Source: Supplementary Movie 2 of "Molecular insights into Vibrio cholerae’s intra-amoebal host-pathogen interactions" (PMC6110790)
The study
The authors infect the free-living aquatic amoeba Acanthamoeba castellanii with wild-type or mutant Vibrio cholerae and use microscopy to study how the bacterium lives in its host. The bacteria can occupy the contractile vacuole, the organelle with which the amoeba collects and expels excess water.

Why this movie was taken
It shows wild-type bacteria within the vacuole, for comparison with separate movies of two mutants, one lacking the main flagellin (flaA) and one lacking a flagellar motor protein (pomB). The bacteria make GFP constitutively (green); the amoeba is unlabelled and seen in transmitted light. Confocal microscopy, with short frame intervals and/or reduced scanning speed. Top left: green channel; top right: transmitted light; bottom left: merge; bottom right: empty. The round compartment filled with green bacteria is the contractile vacuole. Ten frames, about 2.1 s apart, clock from 0.0 to 18.8 s. Scale bar 5 µm. Time since infection is not stated for this movie.

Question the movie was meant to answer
How do wild-type bacteria behave inside the amoeba's contractile vacuole over some seconds?

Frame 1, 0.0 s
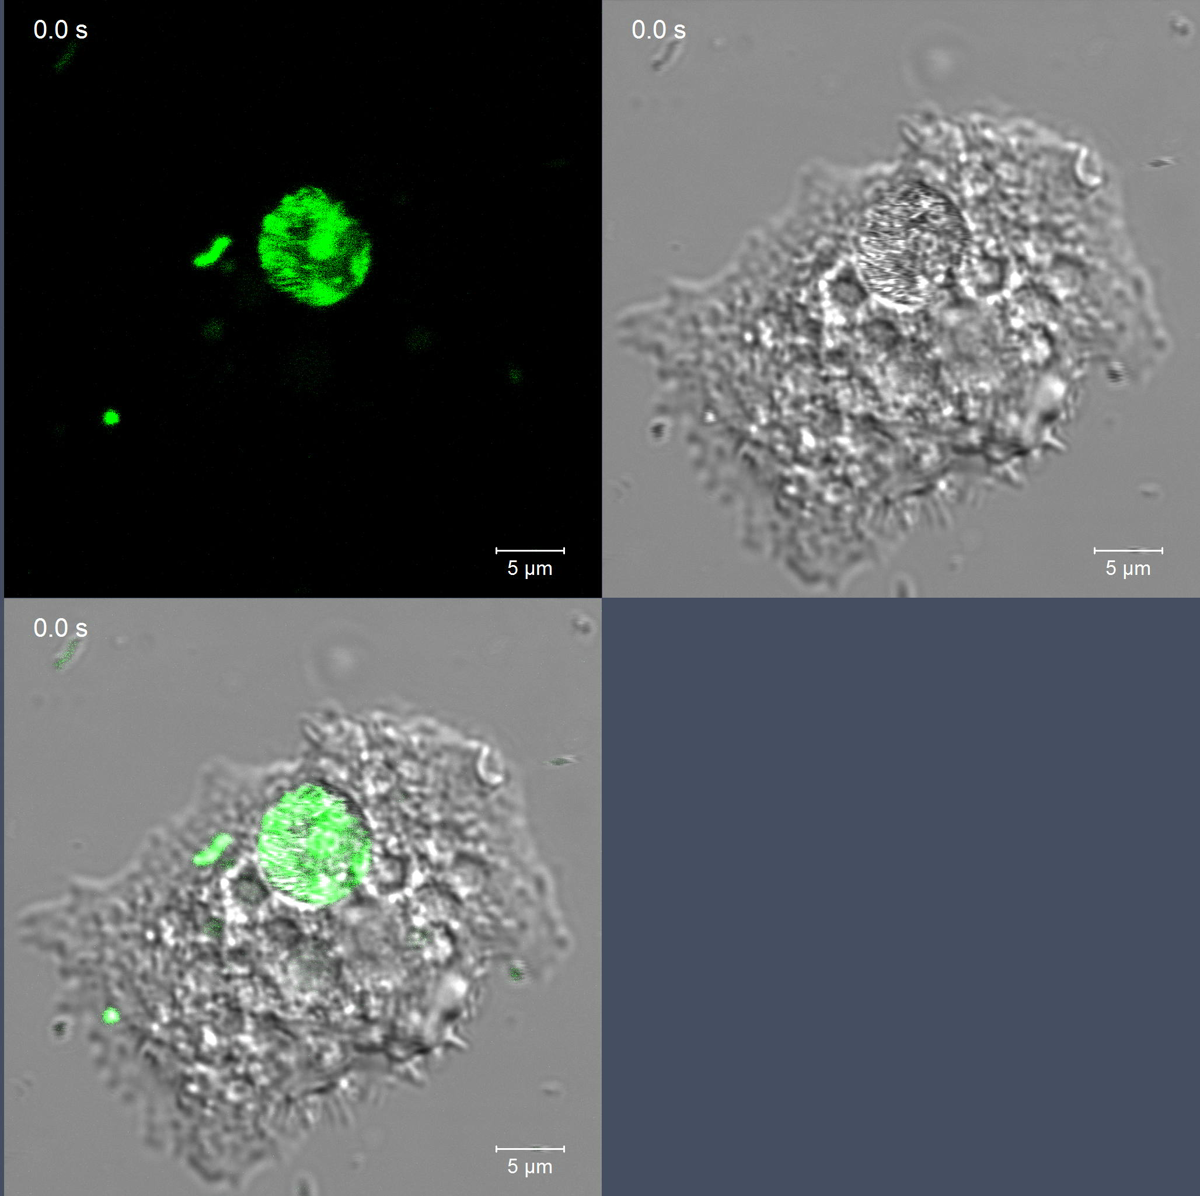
An Acanthamoeba trophozoite, spread with spiky surface projections, is hosting live Vibrio cholerae inside its contractile vacuole. In a healthy amoeba this organelle takes up excess water from the cytosol, swells, then fuses with the plasma membrane and expels its contents, typically over tens of seconds in fresh water. V. cholerae is a curved rod that swims with a single polar flagellum. FlaA is the main flagellin of the filament, and PomB is part of the sodium-driven stator that turns it. The movie asks whether wild-type bacteria, with both parts intact, move within this fluid-filled space.

The vacuole is already heavily colonised: GFP fills a round compartment about 8 µm across, and it has not emptied. The bacteria inside are probably moving quickly, because both GFP and transmitted light break into fine streaks there, as expected when cells shift between successive scan lines. A curved rod just outside the vacuole stays sharp in the same scan, so it is nearly still, perhaps held in another compartment or stuck to the amoeba's surface. The small round spot farther away could be a rod seen end-on or a rounded cell. One frame cannot separate swimming from passive jostling; later frames and the motility mutants bear on that.

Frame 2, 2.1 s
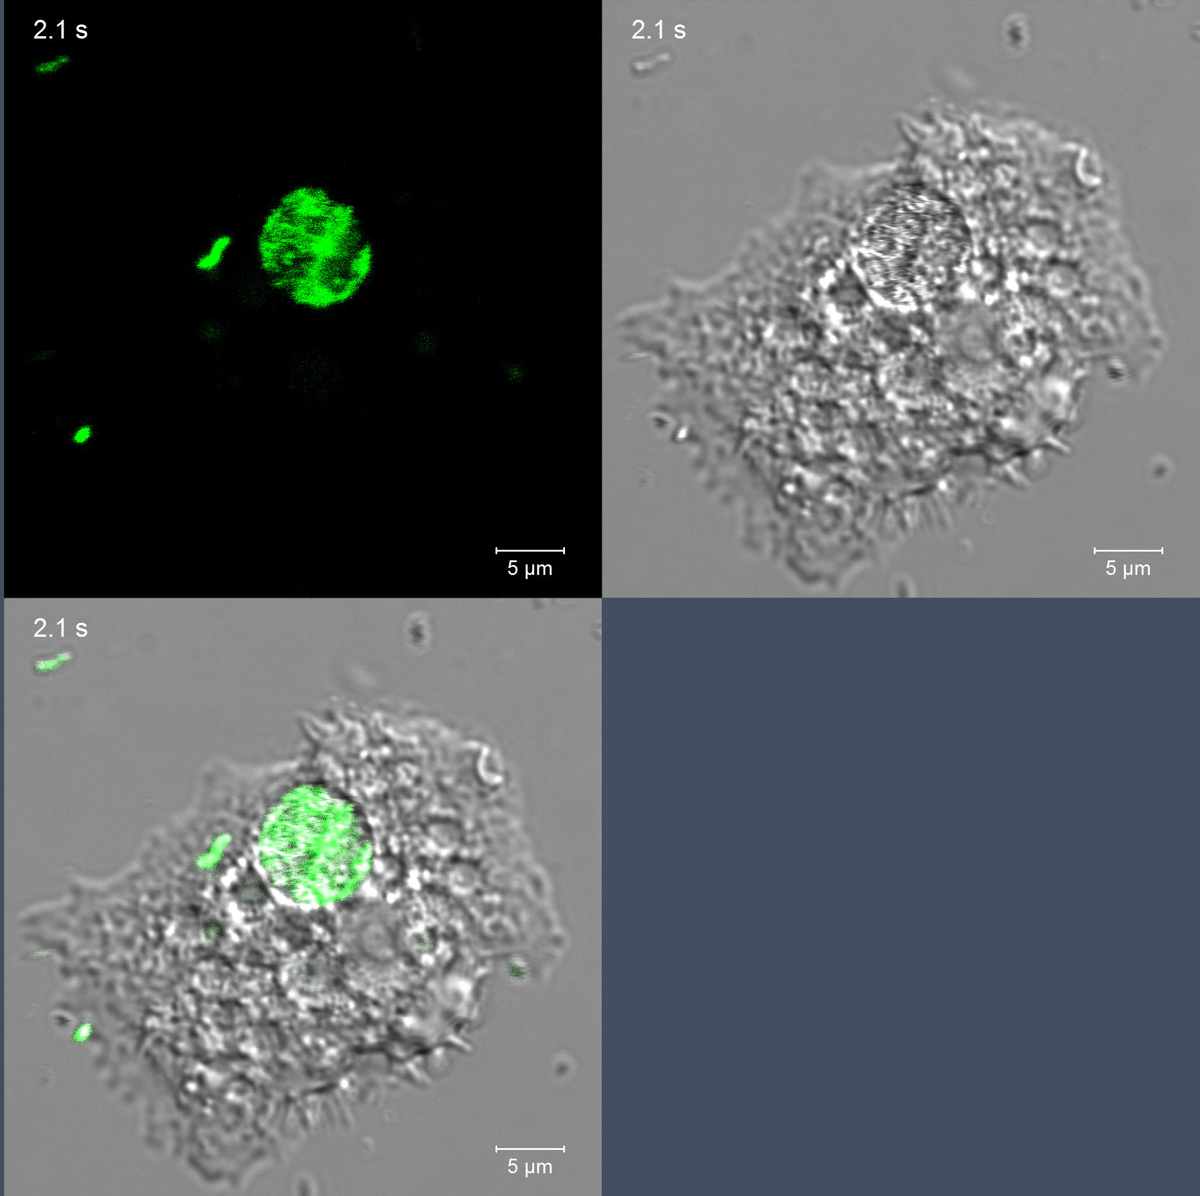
The bacteria in the vacuole are redistributing within about 2 s, while the vacuole keeps its size and outline, so the movement is inside the lumen and not a contraction of the organelle. The GFP pattern has changed across much of the upper and left lumen, and the streaks persist in both GFP and transmitted light. Dense patches remain at the centre, the base and one side of the wall, so some bacteria may be crowded or lingering there, or others may be replacing them. Flagellar swimming in a confined, crowded space is the likely cause, although the mutants are needed to exclude passive stirring.

The neighbouring curved rod barely shifts or tilts, so the whole amoeba is not shaking. The small distant spot, if it is the same cell, has moved about 2.5 µm to the amoeba's margin and now looks oval, favouring a tilting rod. Its net displacement is small enough for drift as well as swimming.

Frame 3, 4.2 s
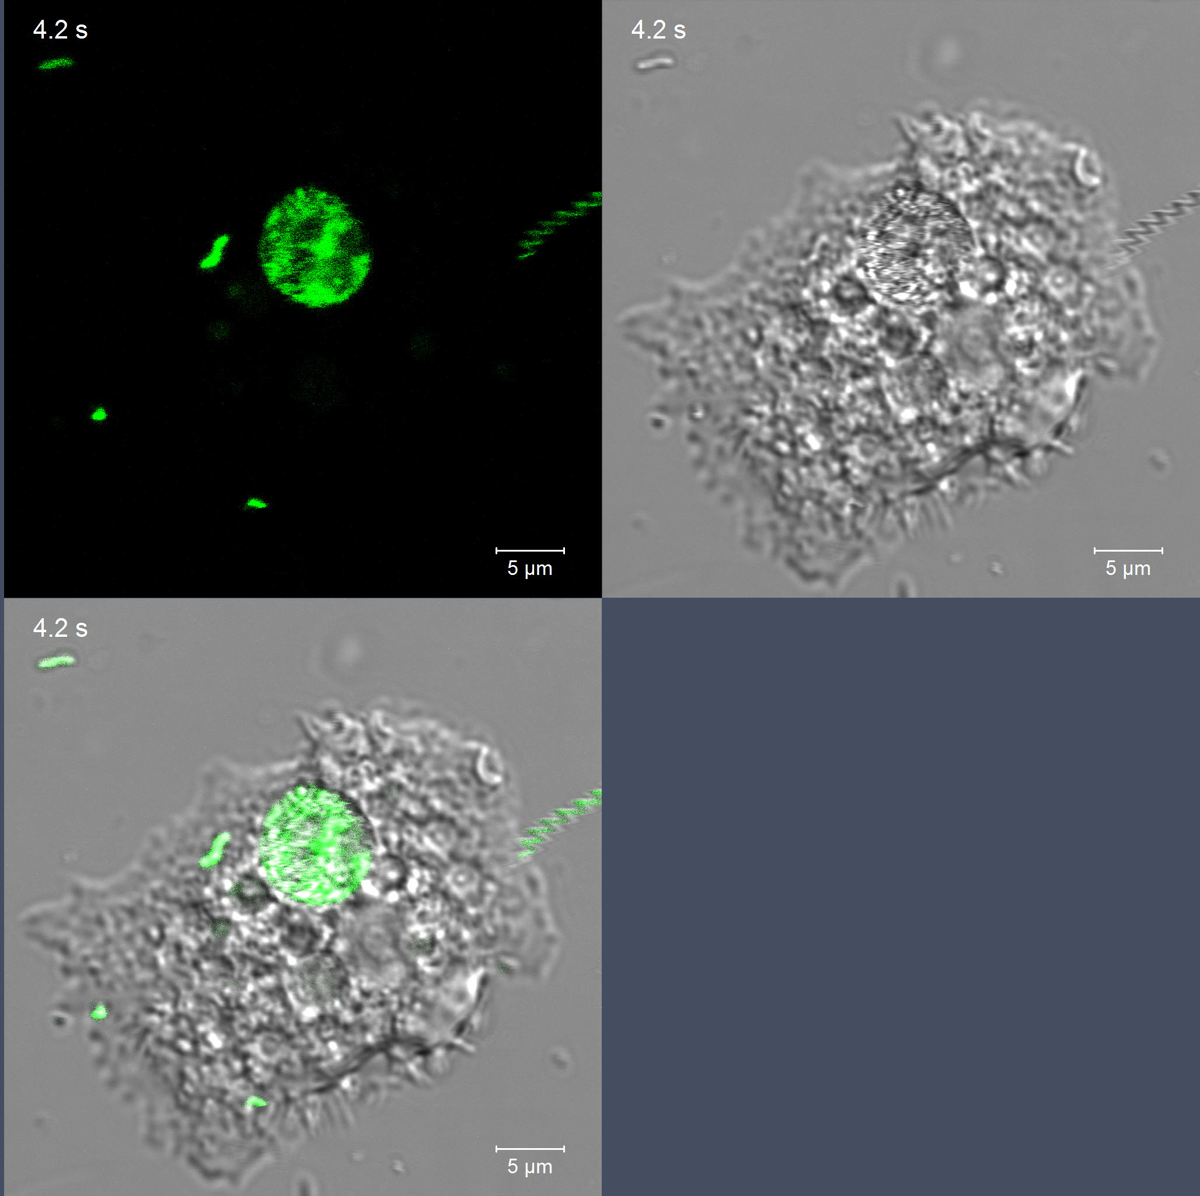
The wild-type bacteria here can clearly swim: outside the amoeba, one leaves a serrated trace about 7 µm long, in both GFP and transmitted light, ending at the amoeba's edge. The moving scan probably caught a single cell repeatedly as its body wobbled against its rotating flagellum. Keeping pace with the scan would require roughly 20 µm/s or more, far beyond diffusion. If scanning ran downward, it was heading toward the amoeba.

This strengthens the case that the similar, shorter streaks inside the vacuole come from swimmers, which the wall and neighbours would turn back. The GFP pattern has again rearranged in the upper and left lumen, while the centre, base and one side stay dense, so those bacteria may be slower or more tightly packed. The vacuole keeps its size and shows no sign of expulsion.

The nearby curved rod remains almost still. Another bacterium has appeared near the amoeba's lower margin, having swum or drifted into the focal plane.

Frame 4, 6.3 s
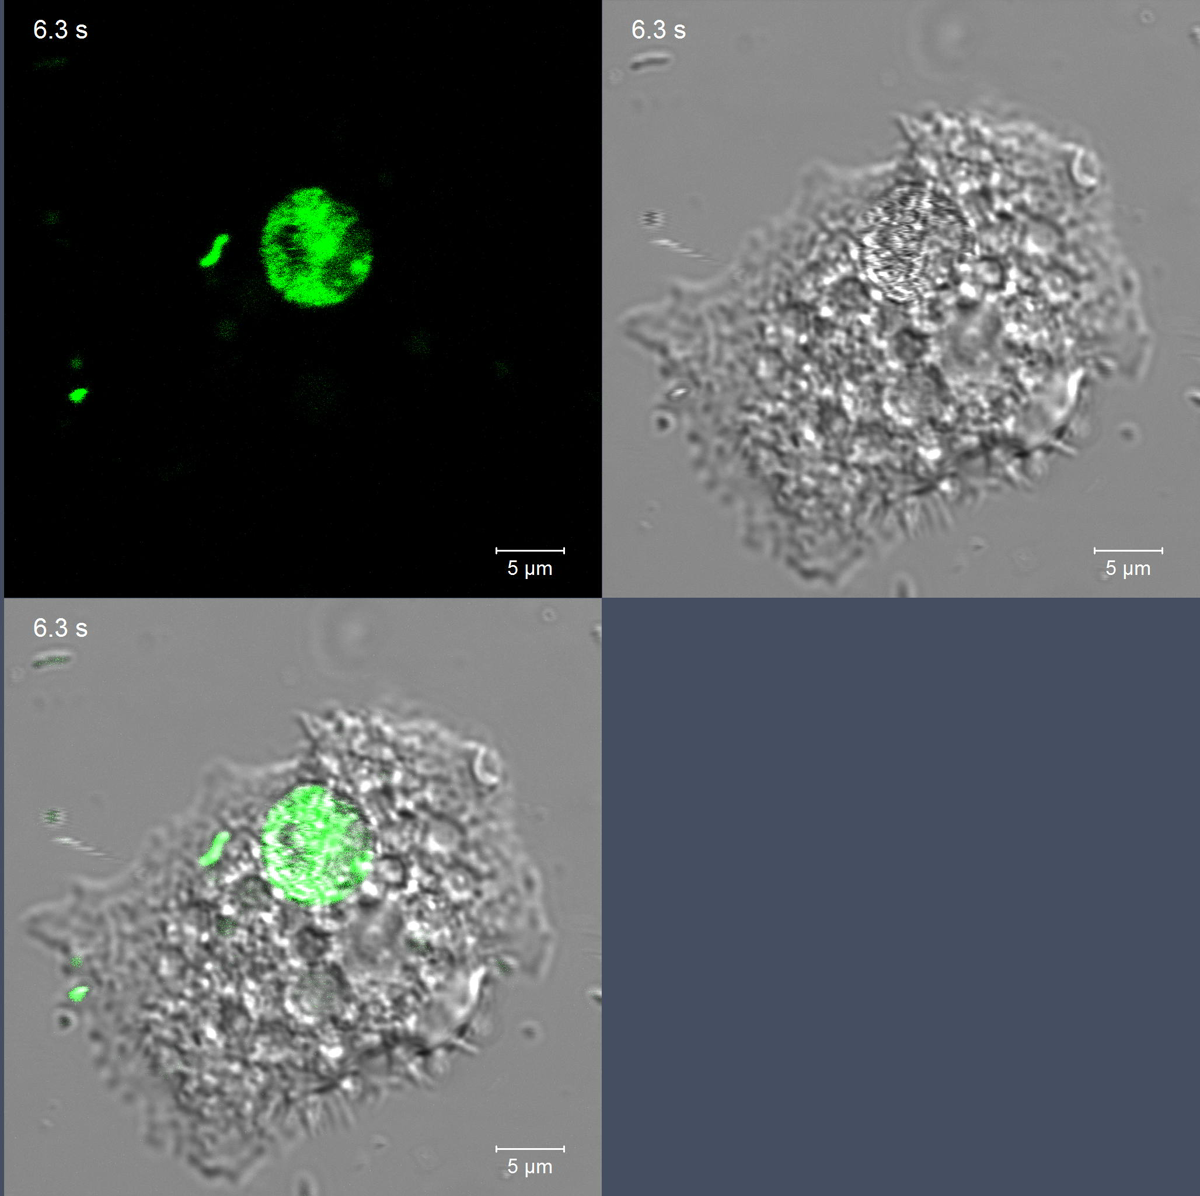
The bacteria in the vacuole are still changing places within 2 s. They now form a dense band from the top through the centre to the base, where the upper lumen was patchy before. A gap has opened on one side, its edges combed into streaks as expected when cells move between scan lines. The centre and base have stayed dense throughout, and the patch on the opposite wall has only become more compact. This favours a mixed population, with fast cells around slower or crowded ones, although rapid exchange could also keep these patches filled. The vacuole holds its size, so the mixing is not driven by contraction.

Outside, the serrated swimmer and the bacterium at the lower margin have gone from view. A new streak beside the amoeba shows in transmitted light with almost no GFP, so it is probably another swimmer outside the thin confocal slice. The small cell at the margin moved about 2 µm, while the curved rod near the vacuole hardly moved, so it is probably held.

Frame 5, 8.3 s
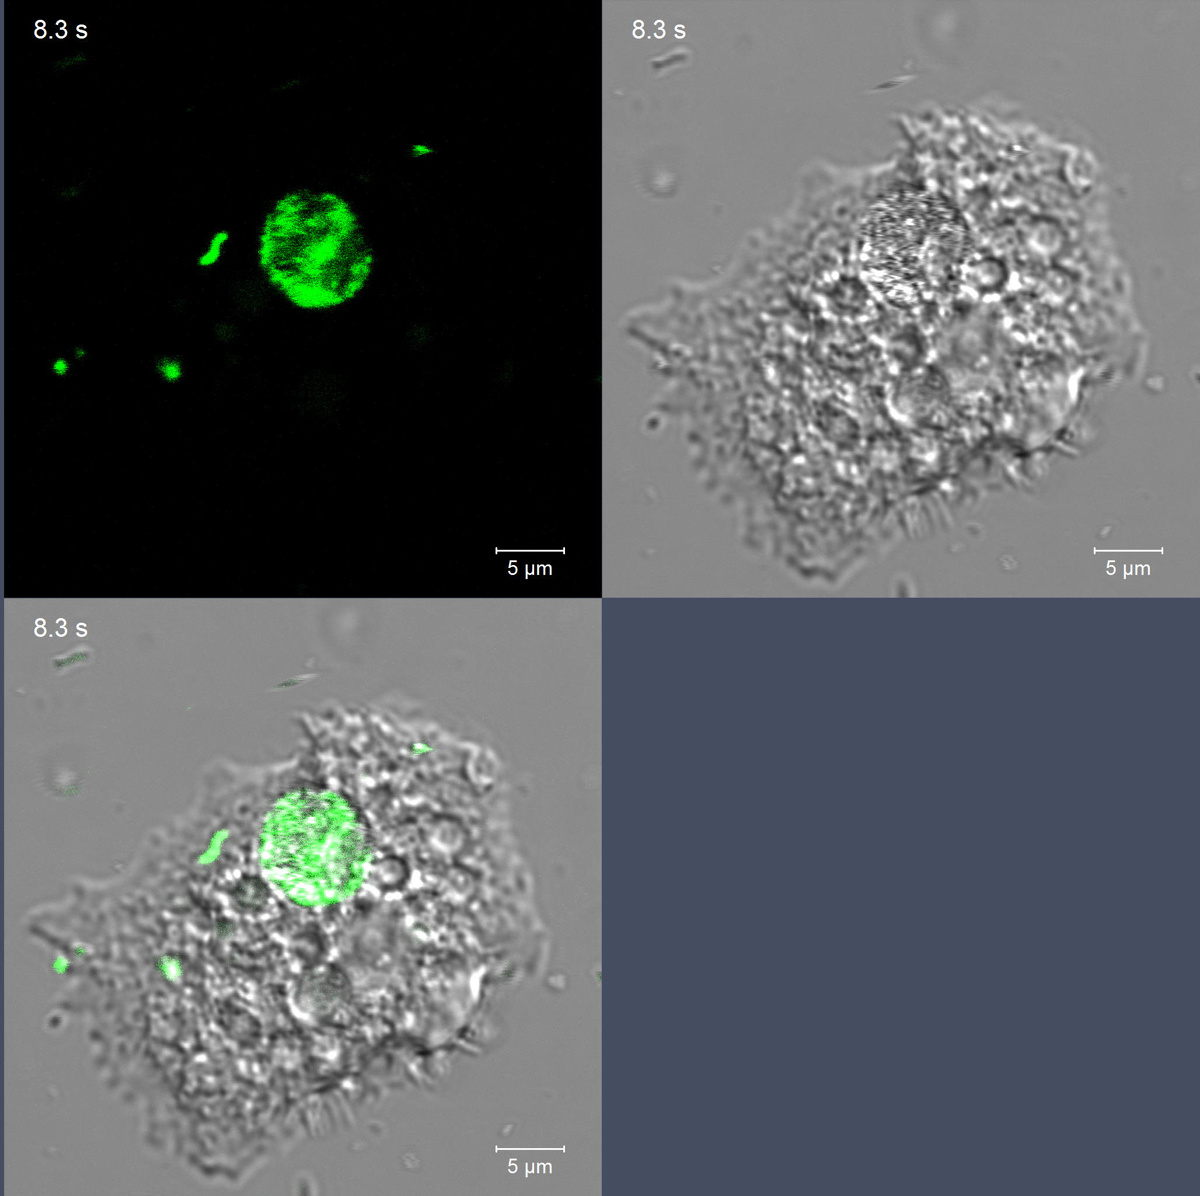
The swimmers in the vacuole have broken up the dense band seen 2 s ago: the top centre of the lumen has thinned, GFP has filled in along the upper wall on the side away from the curved rod, and the opposite gap is again crossed by streaks. The base and a smaller central patch have now stayed dense through every frame, which strengthens the idea of slower or packed cells there, although steady replacement would look the same. The wall patch has spread into a curved strip, so its bacteria are not fixed in place. The vacuole still holds its size, so the mixing again happens without expulsion.

Two more bacteria have entered the confocal slice over the amoeba's body, one ragged and tapered as if moving during the scan. They could be inside the amoeba or swimming above or below it. A new streak beside its upper edge, nearly without GFP, is probably another out-of-slice swimmer. The curved rod remains still.

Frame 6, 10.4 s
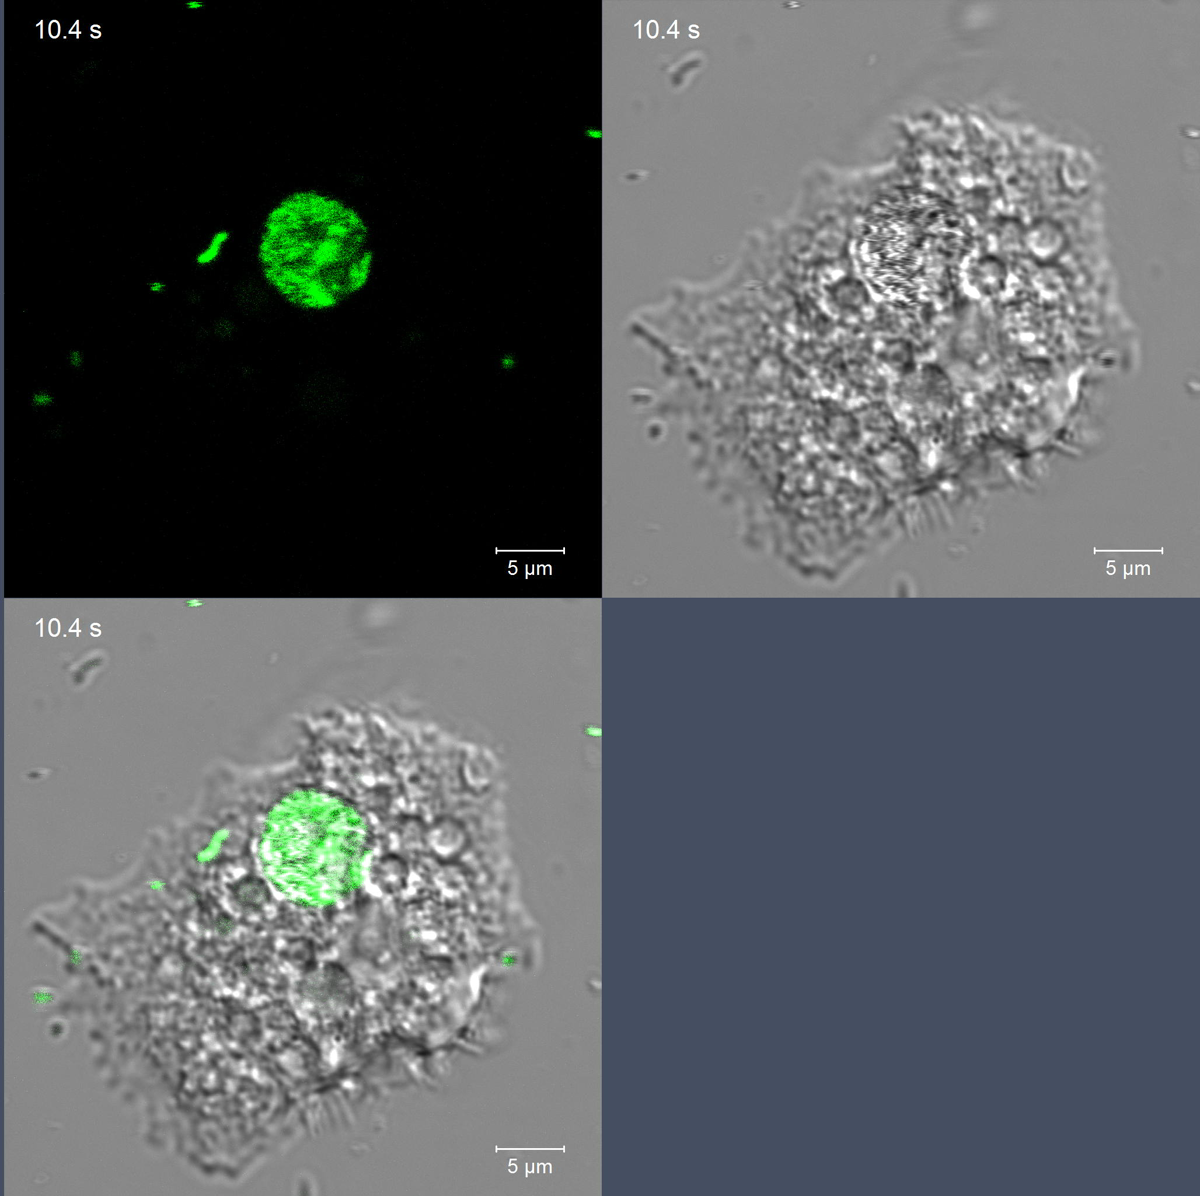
The wild-type bacteria have spread through much of the upper lumen and the side facing the curved rod, filling places that were thin 2 s ago with fine GFP streaks. This mixing stops short of the opposite side: the zone between the central patch and the opposite wall is still thin, as in every earlier frame, and a small GFP spot within it has kept its place. The base crowd has lost about half its dense area and shrunk to a narrow wedge, so the cells at its flanks come and go as swimmers collide with the wall and each other, while its core stays dense. The smaller central patch also persists. Slow or held cells at these places would explain that, and so would constant refilling. The vacuole stays the same size, so expulsion is not driving this.

The two bacteria over the amoeba's body have left the slice, and several others have appeared around its margins, showing rapid traffic outside too. The curved rod remains nearly still; its S shape suggests a cell near division, or two joined daughters, though this is a guess.

